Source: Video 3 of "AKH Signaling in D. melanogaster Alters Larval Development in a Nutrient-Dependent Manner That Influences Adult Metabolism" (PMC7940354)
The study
The authors ask whether AKH, a peptide hormone made by the corpora cardiaca, acts during larval development. One part tests its effect on calcium in the prothoracic gland (PG), the gland that makes ecdysteroids.

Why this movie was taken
PG cells express the calcium sensor GCaMP6m (spok-GAL4 driver). The central nervous system and ring gland were dissected together from larvae about 88-90 h after egg hatching, kept in haemolymph-like saline and filmed by confocal microscopy. AKH (1 µM) was added at 5 min. Both panels are wild type for the AKH receptor (AkhR+): left, AKH without tetrodotoxin (TTX); right, AKH with 100 nM TTX, which blocks synaptic input from the nervous system. Warmer colours mean higher calcium. This is block 4, 45-60 min; scans were taken every 5 s. No clock, panel labels or scale bar are seen in the two frames checked; player bars are visible below the panels. Panel identity comes from the caption and file number only.

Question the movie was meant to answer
How does calcium activity in the PG compare with and without TTX late in the recording?

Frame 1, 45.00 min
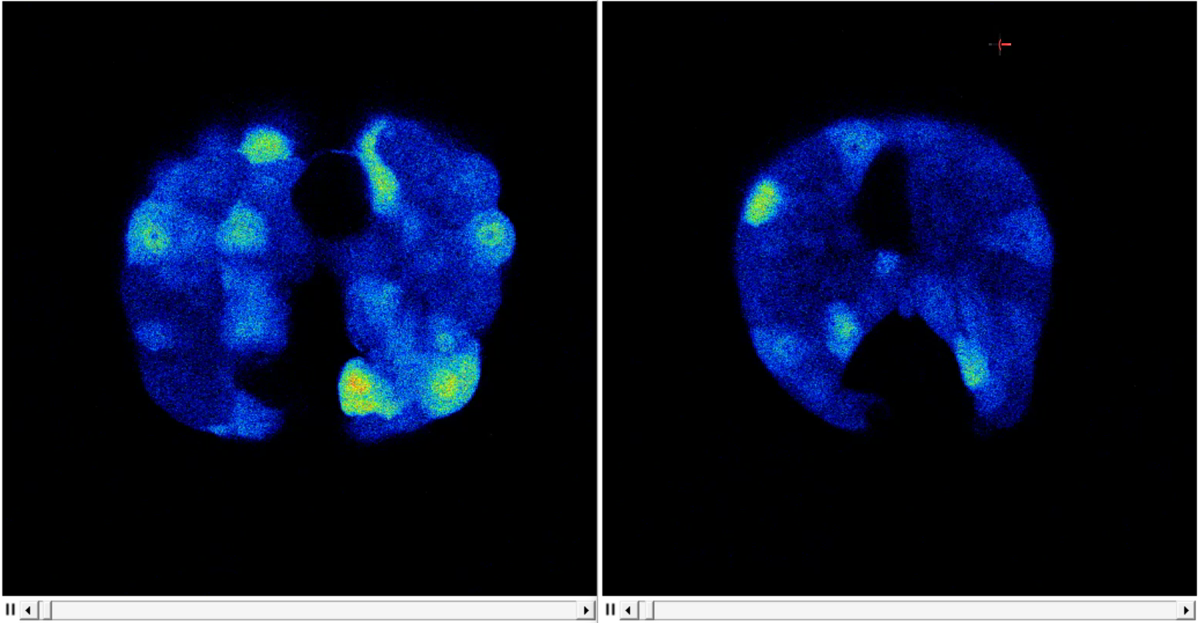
The prothoracic gland (PG) is built of large, polyploid steroid-making cells that form the bulk of the larval ring gland. The corpora cardiaca, the source of AKH, sit in the same ring gland, and brain neurons send axons onto PG cells. Work elsewhere shows that calcium rises in PG cells can drive release of ecdysteroid-filled vesicles, so GCaMP6m here reports a signal close to hormone output, not ecdysteroid itself. AKH could act directly through AkhR on PG cells or indirectly through neurons. TTX tests this by blocking sodium-channel action potentials: activity that survives it need not depend on neuronal firing.

Forty minutes after AKH, both glands hold calcium unevenly, cell by cell. Without TTX, several cells in both lobes are raised, the strongest at one end of one lobe, beside quiet neighbours. Two raised cells show a ring around a dimmer core, probably a nucleus that largely excludes the sensor. With TTX, one cell at the lateral edge is strongly raised, two beside the central gap moderately so, and most others sit near baseline. Some PG cells therefore keep high calcium despite TTX, though fewer in this optical section. The unlabelled gaps are spaces or non-PG tissue. One frame cannot separate brief spikes from sustained elevation, nor show that AKH caused either.

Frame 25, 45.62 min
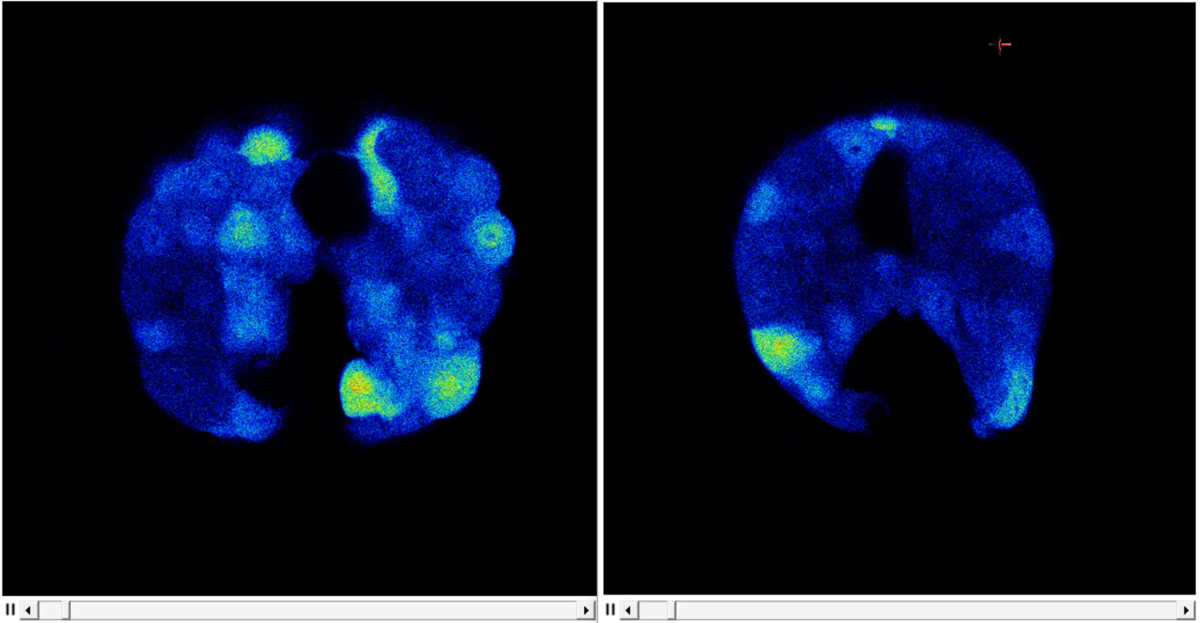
PG cells under TTX are firing separate calcium transients, each on its own schedule. The lateral-edge cell, high at the start, fades over about half a minute, and the two cells beside the central gap also decline, one sooner than the other. Meanwhile a cell farther along the lateral edge climbs over roughly 15 s and stays high. A cell at the tip of the opposite lobe then jumps within about one scan and is already dimming as a small midline cell lights up. Fast rise and slower decay suggest calcium release or entry followed by pumping out, perhaps IP3-driven downstream of AkhR. The scattered order argues against one wave or a shared neuronal command.

Without TTX, one ringed lateral cell returns toward baseline, but most raised cells barely change, so they hold sustained elevations here. My earlier "keep high calcium" under TTX was misleading: those cells were caught mid-transient. Spiking here does not need TTX-sensitive firing, though AKH's role remains untested without a no-AKH control.

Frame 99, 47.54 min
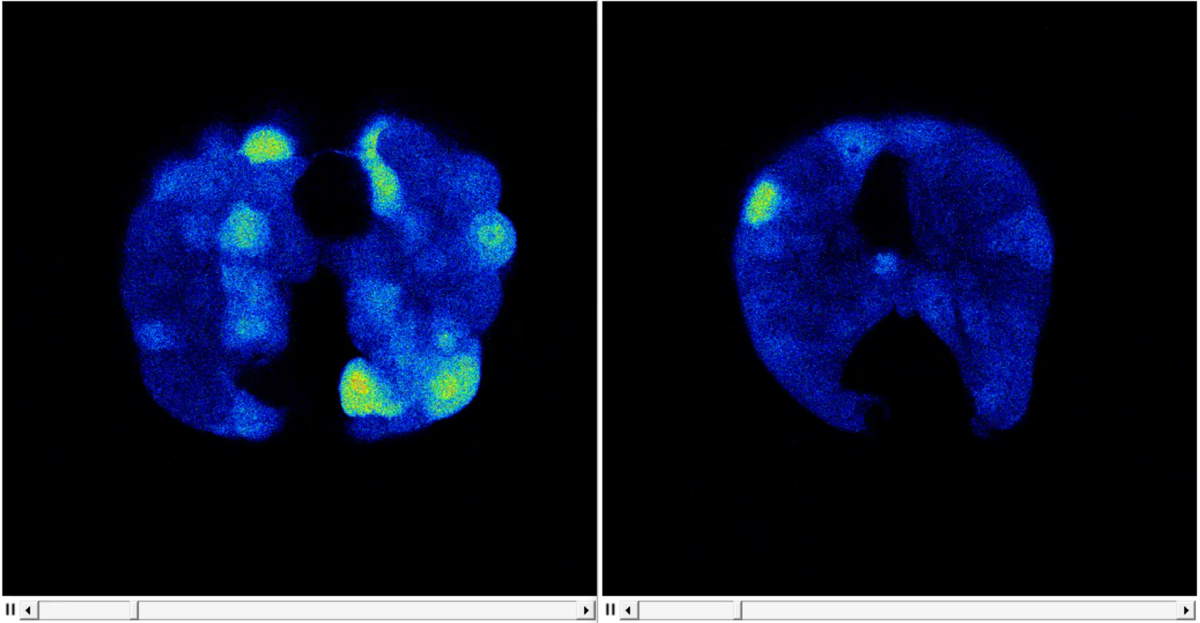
Individual PG cells under TTX are firing repeatedly, so their calcium machinery recovers and restarts without sodium spikes from neurons. The cell at the tip of one lobe rises three times, about 30-50 s apart, falling at least part of the way back between peaks, then stays low; each rise appears first in a small cell at the very tip. This resembles IP3-receptor release alternating with store refilling, though cyclic calcium entry could do the same. Near the midline, the small active cell is followed about 17 s later by its larger neighbour, which stays raised for about a minute and outlasts it; calcium or IP3 may pass through gap junctions, but coincidence would look alike. An upper lateral cell subsides, then climbs over more than 40 s back to about its opening level, so my "fast rise and slower decay" does not fit every cell.

Without TTX, the same cells hold nearly steady elevations for these two minutes. Neuronal input might sustain them, but so could impaired calcium clearance in stressed cells. Similar raised cells were already present in this gland before AKH was added (Supplementary Video 1), so they need not be a response to it.

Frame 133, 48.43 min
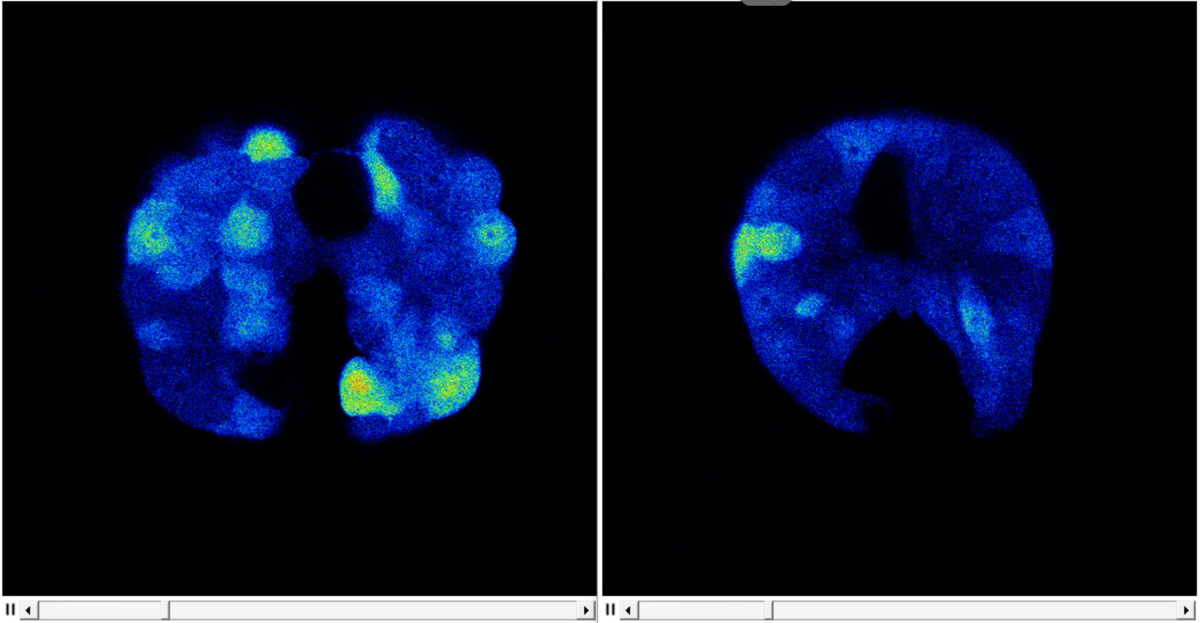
Without TTX, the ringed lateral PG cell that faded at the start fires again, about three minutes after it was last high, so this gland does not only hold calcium: at least one cell releases, clears and restarts. A weak rise appears first in a cell just inside the lateral edge. The lateral cell then climbs within about 10-15 s, brightest around its dimmer nucleus, with milder rises in the cells around it. This local grouping suggests calcium or IP3 passing between neighbours, though shared neuronal input could also recruit them. The long-raised cells barely change.

With TTX, activity again moves among cells. A cell at the tip of the other lobe fires and is back near baseline within about 10 s, while the tip that had fired three times stays low. The upper lateral cell fades over roughly 30 s as tissue directly beside it rises, consistent with local coupling. A small inner cell and an elongated cell in the opposite lobe rise at almost the same time, too far apart for simple cell-to-cell spread within this plane, so probably independently.

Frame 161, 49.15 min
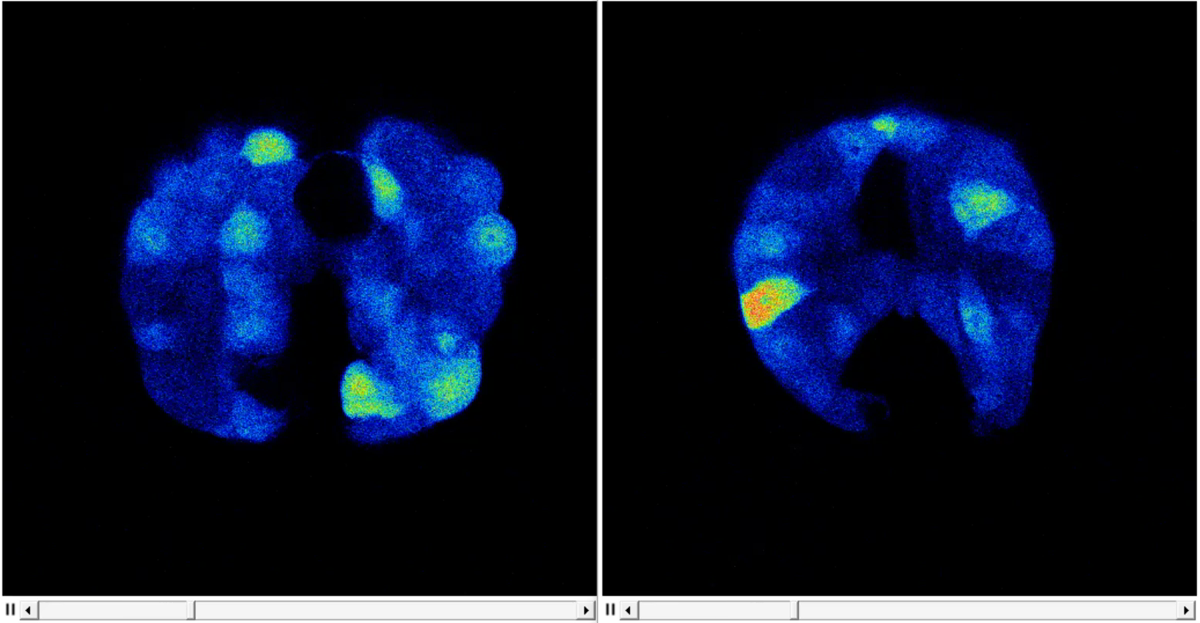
Without TTX, the lateral PG cell that refired clears its calcium again: it stays raised for about 20 s, then falls most of the way back within another 20 s, and the milder rises around it subside too. Having now cleared twice, this cell can still pump calcium out, which weakens gland-wide impaired clearance as an explanation for the sustained cells, most of which barely change.

With TTX, activity moves down the lateral edge. As the raised cells there hold their calcium, the adjoining cell begins to rise, climbs over about 15-20 s to the strongest level in this gland, and stays there while the first cells fade. That order fits calcium or IP3 crossing gap junctions, although the neighbour could simply have reached its own threshold. The small midline cell fires a second time and, later, a large cell inside the opposite lobe switches on, well separated from this pair, so local spread cannot easily explain all the firing. The elongated cell peaks and slowly declines.

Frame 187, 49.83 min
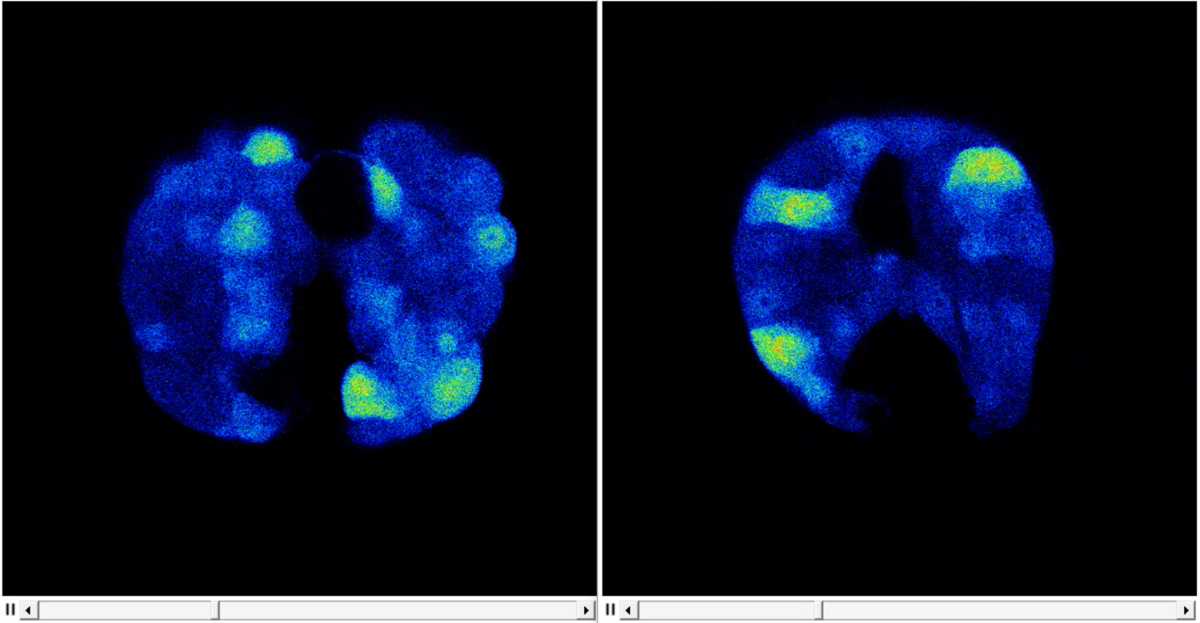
Under TTX, PG cells appear to pass activity to their neighbours, now in both lobes. Along the lateral edge, the strongest cell clears its calcium over about half a minute. The next cell down stays weakly raised, then jumps within about one or two scans while the first is still falling, and a smaller cell beyond it rises in almost the same scan. In the opposite lobe, the large inner cell recruits its outer neighbour, both stay high for about 10 s, then the first falls while the second peaks. Repeated neighbour-to-neighbour order strengthens the case for IP3 or calcium crossing gap junctions, with delay while each cell reaches release threshold, so "each on its own schedule" was too strong. An upper cell just inside the lateral edge fires with the lower lateral jump, about 10 s before the edge cell it adjoins; it lies well apart from both relays, so independent starts probably continue.

Without TTX, the lateral cell finishes returning to near baseline and the sustained cells barely change; no comparable relay appears.

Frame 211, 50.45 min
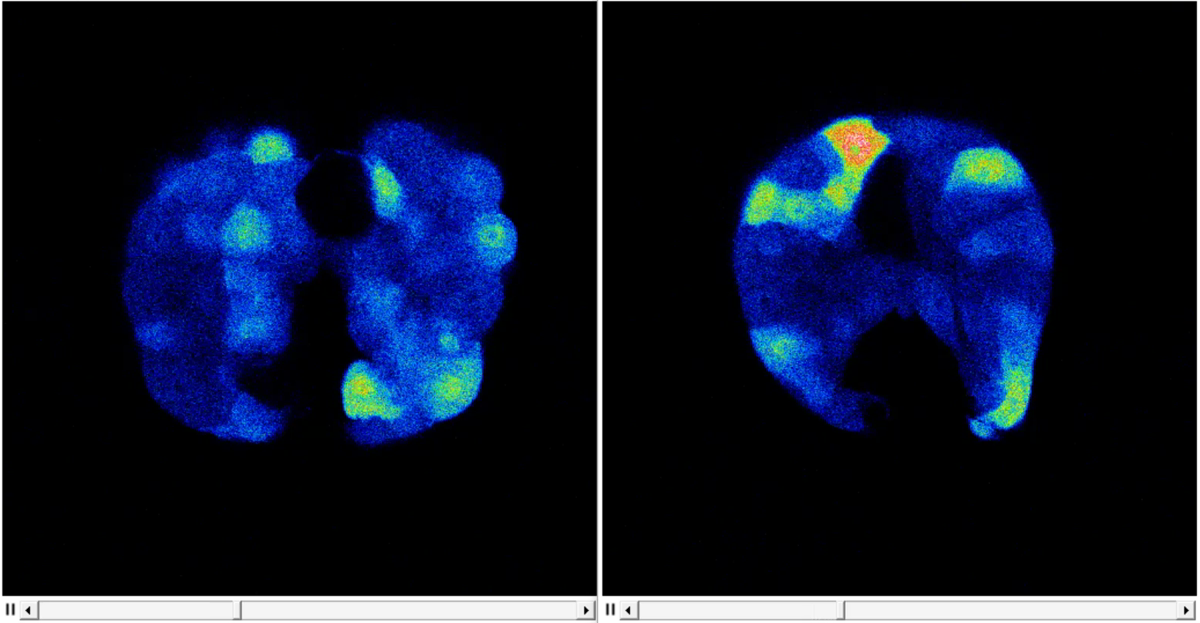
With TTX, a calcium relay runs through three PG cells and ends in the strongest response of this interval. The raised cell in the upper part of one lobe holds its level while the cell on its inner side, beside the central gap, climbs over about 15-20 s. The next cell forward brightens weakly, then jumps within about 10 s. A weak rise before a sudden jump suggests that a signal from the neighbour, probably IP3 or calcium, pushes the cell past a threshold where release feeds on itself. Purely electrical spread should be much faster than these delays. The relay skirts a cell that stays quiet despite touching active ones, so contact is not enough; it may be refractory or weakly coupled.

Lower on that edge, the lateral cell and the smaller one beyond it clear together, and no further cell is recruited there. The opposite lobe's upper cell peaks and starts to decline, while its far tip and the adjoining elongated region light up, too distant to be the same relay.

Without TTX, the sustained cells barely change.

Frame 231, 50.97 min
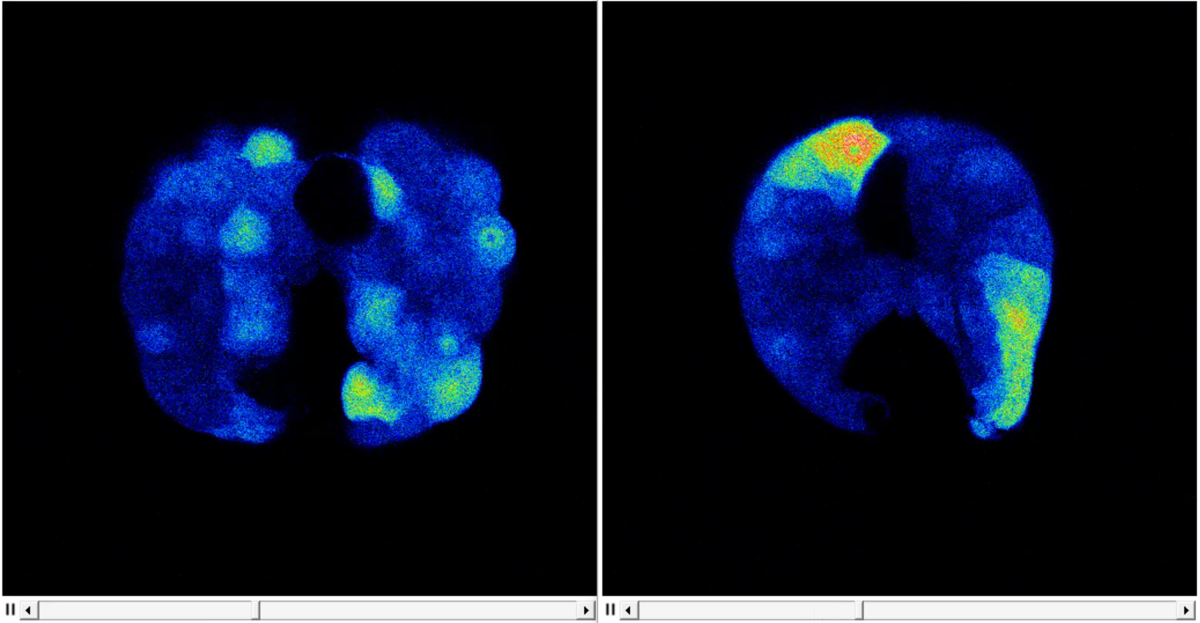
With TTX, two PG calcium relays advance in opposite lobes, so cell-to-cell recruitment continues without sodium spikes from neurons. In the lobe with the strongest cell, the lateral cell and its inner partner clear most of their calcium over about 25 s. The strongest cell stays high while the tissue on its lateral side climbs over about 20 s. The cell the relay had skirted then brightens within about one scan. That corrects my guess that it might be weakly coupled: it can respond, and was more likely late to threshold or refractory.

In the opposite lobe, the elongated region fills forward from the raised tip within about 10 s, the adjoining cell follows 5-10 s later, and the rise then stops at a straight edge, probably a cell border. Such stepwise delays fit IP3 or calcium crossing junctions, though gap junctions are not tested here. The upper cell there returns to near baseline.

Without TTX, one cell beside the central gap rises modestly and holds; the sustained cells barely change.

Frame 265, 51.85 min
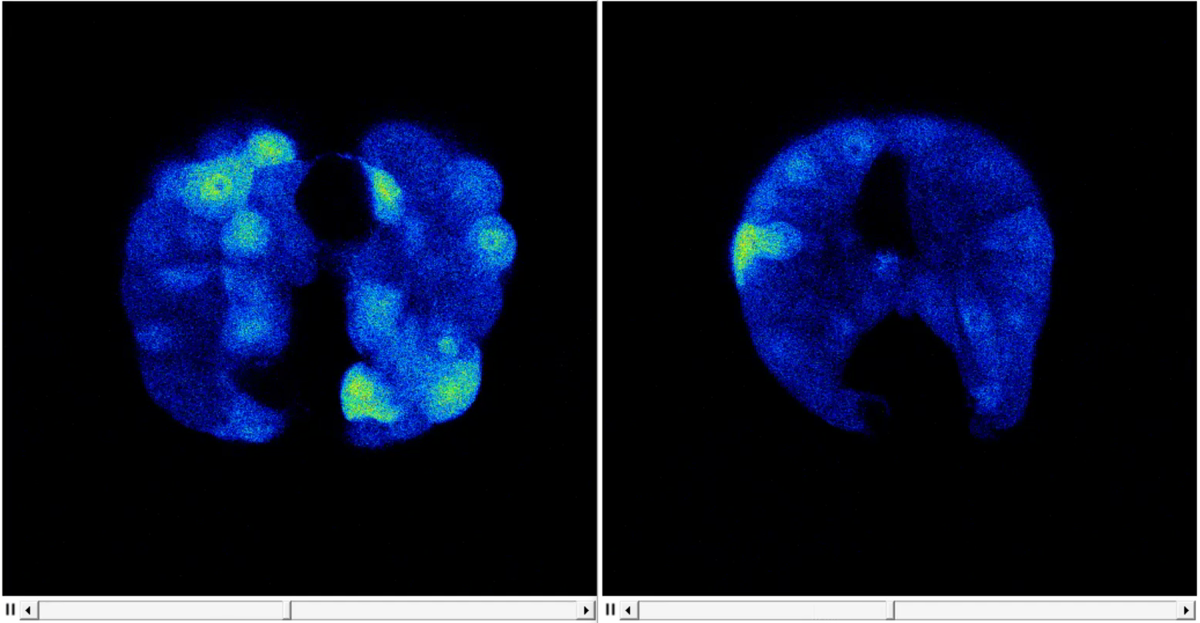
Under TTX, the PG's two relays end as cells clear their calcium in roughly the order they were recruited, so each cell probably runs its own timed cycle of release and clearance. The strongest cell loses its calcium gradually over about 40 s, leaving a faint ring around its nucleus. Its lateral neighbour becomes the strongest, holds for about 20 s, then returns close to baseline. In the opposite lobe, calcium falls first at the tip of the elongated region and later in its forward part.

As the upper pair fades, two adjoining cells farther back along the lateral edge fire. The inner one is weakly raised first, the edge cell then jumps within about 10-15 s to the higher level, and the inner cell climbs behind it. The same two cells fired together near 48.2 min. Dimmer tissue separates them from the upper pair, so they may have started independently or been reached outside this optical section.

Without TTX, an upper cell beside a sustained one rises over about 20 s, dips slightly, then strengthens again. This gland therefore still starts new responses, while its other sustained cells barely change.

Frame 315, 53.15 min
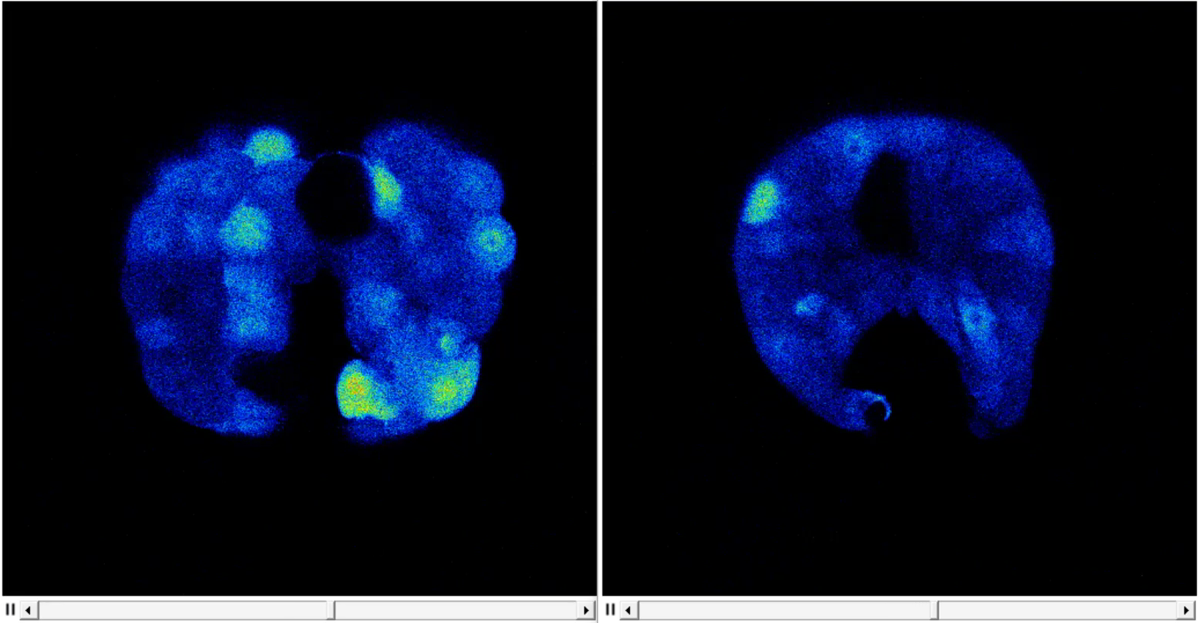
Without TTX, the ringed lateral PG cell fires again, about four minutes after its previous rise, so it behaves like a slow oscillator. It jumps within about 13 s, with a weak rise just inside the edge coming first, as near 48 min, and milder rises around it. The upper ringed cell is still raised at that moment and then clears over about 50 s, so it could have triggered the lateral cell, but the lateral cell fired before without it. It holds for about 40 s, then fades to near baseline. Local coupling is therefore plausible in both glands, with neuronal firing not required for it but possibly adding a steadier background. Most sustained cells barely change, though one beside the central gap declines and the lobe-tip cell strengthens slightly, so some sustained calcium is adjustable.

With TTX, the lateral cell fades before its inner partner, and the adjoining cell nearer the upper end, which has already fired several times, climbs within about 15-30 s to the strongest level. A small inner cell and the opposite lobe's elongated cell also fire, far enough apart to suggest separate starts. A thin rim at one lobe tip rises last, its cell unresolved.

